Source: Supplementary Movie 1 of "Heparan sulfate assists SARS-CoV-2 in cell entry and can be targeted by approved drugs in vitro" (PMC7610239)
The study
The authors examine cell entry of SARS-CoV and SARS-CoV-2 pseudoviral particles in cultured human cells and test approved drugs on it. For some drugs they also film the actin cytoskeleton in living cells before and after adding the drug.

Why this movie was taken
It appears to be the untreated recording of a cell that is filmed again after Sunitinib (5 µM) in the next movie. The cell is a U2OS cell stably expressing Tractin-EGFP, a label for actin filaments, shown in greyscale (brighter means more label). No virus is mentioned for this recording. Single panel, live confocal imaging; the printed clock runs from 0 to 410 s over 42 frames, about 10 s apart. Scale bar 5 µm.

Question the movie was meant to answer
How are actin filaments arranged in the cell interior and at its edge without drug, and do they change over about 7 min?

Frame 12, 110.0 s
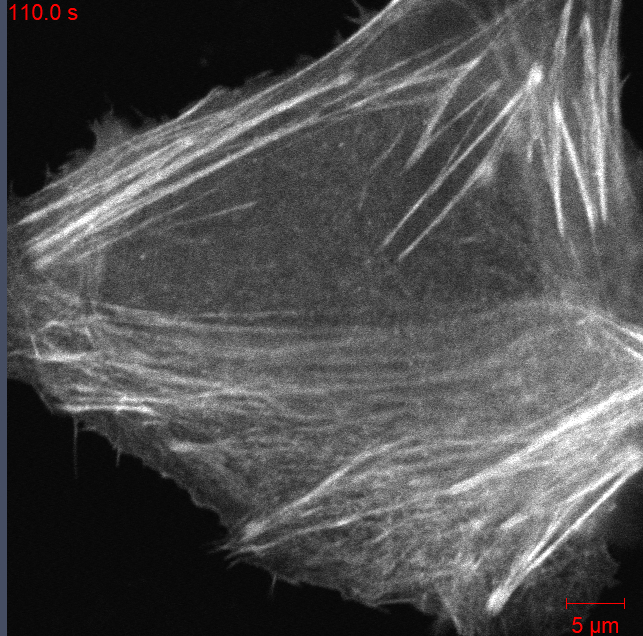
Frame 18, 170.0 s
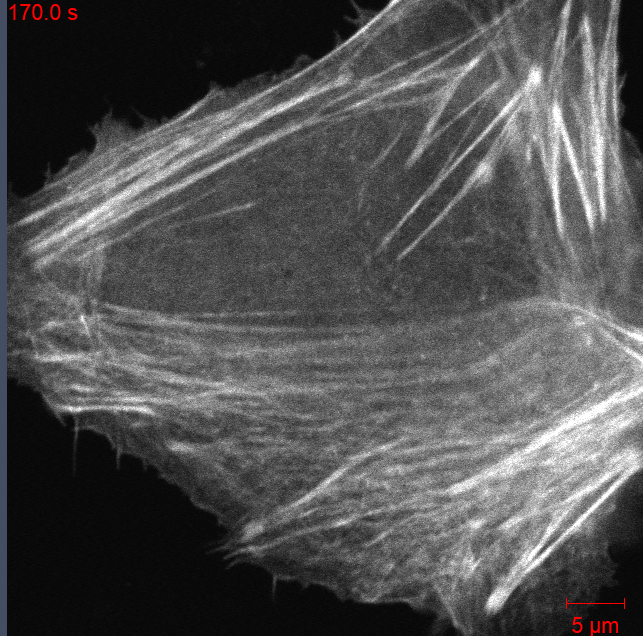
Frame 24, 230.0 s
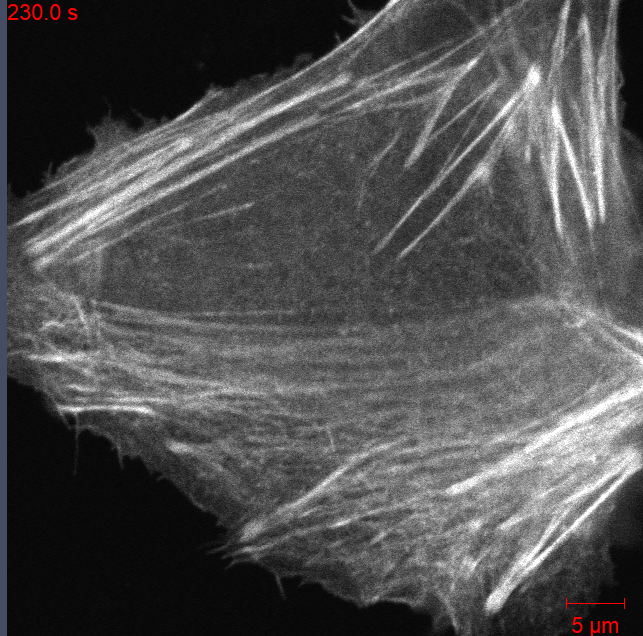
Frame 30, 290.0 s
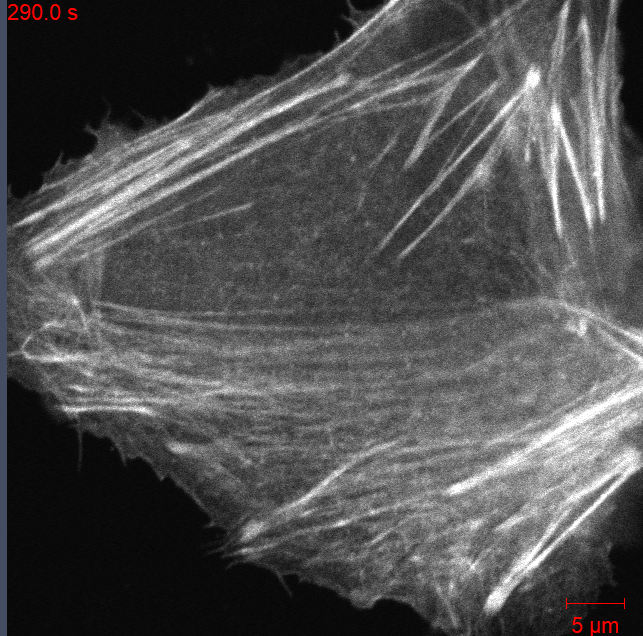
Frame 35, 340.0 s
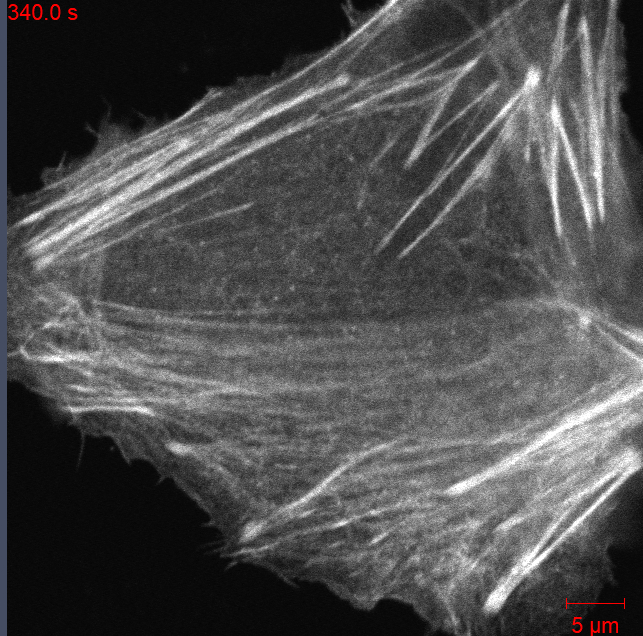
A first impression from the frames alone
Repeated actin bursts at one junction: hook, open ring, then a lasting compact spot. Seen: small bright actin pieces lie just under the arc from about 90-180 s. At almost the same place, a hook grows by 290 s and opens into a ring-like shape about 2 µm across near 300-320 s. From 330 s it shrinks to a compact spot that lasts to the end. The adjacent cables change little. Known: macropinocytic cups, small ruffles and actin-coated vesicles can all look ring-like in F-actin. Inference: the junction may be a preferred assembly site, and the lasting spot may be an actin-coated closed compartment or a residual actin node. The notes describe one build-and-collapse episode. The earlier activity at the same spot and the lasting end product suggest recurrence rather than a single event.

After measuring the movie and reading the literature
Actin curl opens once, then becomes a spot
In one untreated human cell, actin beside a cable junction formed one open curl about 2 micrometres across and within about 40 seconds drew back into a bright spot, close to where a similar spot had been seen when filming began.

What could not be shown comes first. Whether this is membrane, and whether it closed, needs depth and a membrane or fluid marker, which this movie lacks. The claim of repeated bursts was tested and not supported: the early piece varies by 0.36, hardly more than the largest of 25 ordinary cortex windows (0.34), and is bright in 20 of 22 frames from 50 to 260 s. A favoured assembly site is not supported either, as the left end of the cell fluctuates more.

What is seen is one event, at one junction, in one untreated cell. After drift correction, with the side cables steady to about 0.3 pixel, a faint piece of actin lies under the arc. At 270-290 s it becomes a hook, at 300-310 s a two-limbed curl about 2 µm across, and by 340 s a compact spot that lasts to the end. Brightness rises from 1.27 to 1.8-1.9 times the cortex. Slow sharpening of the whole image may inflate that rise (r=0.82), but frame-to-frame changes do not follow sharpness. The curl looks open at its upper left; my automatic closure score failed on a clear ring elsewhere, so closure stays undecided.

The spot may not be a new product. A bright node was present in the first four frames, then faded. The late spot is about 0.5 µm away, and the arc itself moved slightly, so it could be the same structure or another.

I think a small ruffle that curled and fell back towards the junction is most likely (0.5). Actin remodelling without a fold is close behind (0.3); a coated closed vesicle and a focus effect are less likely (0.1 each).

In 1 of 5 other movies, the other untreated cell, a bar brightens, fades, returns, bends and becomes a lasting ring of about 1 µm. The full sequence ending in a spot appears in none. The same junction after Sunitinib shows no hook in all 60 frames, which says nothing firm about the drug. Movies 3, 4 and 6 were only sampled.

The paper does not report the event in the text, Fig. 4 or Fig. S3. The nearest work is on circular dorsal ruffles that form and close repeatedly in one place in fibroblasts, and on macrophage ruffles that curve and sometimes collapse. What remains is a small single example of a known kind of behaviour.

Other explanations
1. Cortical or junction actin remodelling without membrane folding, about 0.3. For: bright node at 0 s, thin strands radiating from the spot at 380-390 s, persistent bright arc stretch at the same junction in movie 2. Against: wide curl with two limbs.
2. Closed macropinosome with actin coat (the first reader's lasting compartment), about 0.1. For: the curl; movie 5's lasting rings. Against: rim gap, no resolved hole in the spot, spot stays at the junction, similar node before.
3. Focus change or a fold passing through the plane, about 0.1. For: slow sharpening (r=0.82 with the trend). Against: 10 s shape changes uncorrelated with sharpness changes, cables fixed. A single plane cannot exclude it.
Preferred assembly site: not supported. Early flicker is at the limit of 25 control windows. Other places fluctuate more; the strongest is the left loop at (26,347), range 0.97 against 0.43 here, which also breaks and re-forms at 280-300 s.

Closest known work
Nearest: PMC4289068 (opened in passages). Circular dorsal ruffles on fibroblasts re-appear periodically at the same position in small regions, expand briefly and close at once, recovery as short as one minute. Same: curl/ring and collapse. Differs: fibroblasts, larger waves, proven repetition; here one curl.
PMC8355319 (opened in passages): macrophage ruffles curve and collide into macropinosomes; under PI3K inhibition spherical shapes collapse back. Same: curving then possible failed closure. Differs: macrophages, 3D membrane imaging.
PMC5708734 (opened in passages): Arp2/3-dependent cortical actin nodes in NRK cells. Same: compact node linking filaments. Differs: sub-micron, no hook stage in passages read.
Abstract only: PMC5481797, PMC5316839.
Left as new: only the place, an arc-cable junction in a U2OS cell, and a node seen before and a spot after, n=1.

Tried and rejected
- Early repeated bursts against 25 control windows: range 0.36 against a control maximum of 0.34; not clearly above.
- Automatic closed-ring score: near zero here, but also failed on the obvious ring in movie 5, so uninformative about closure.
- Softer ring score: 0.34 in frame 31, above the 99th percentile (0.22) but below crossing-cable values up to 0.71; not specific.
- Global hotspot map did not single out the junction.
- Literature search on actin flashes on vesicles gave no closer match.

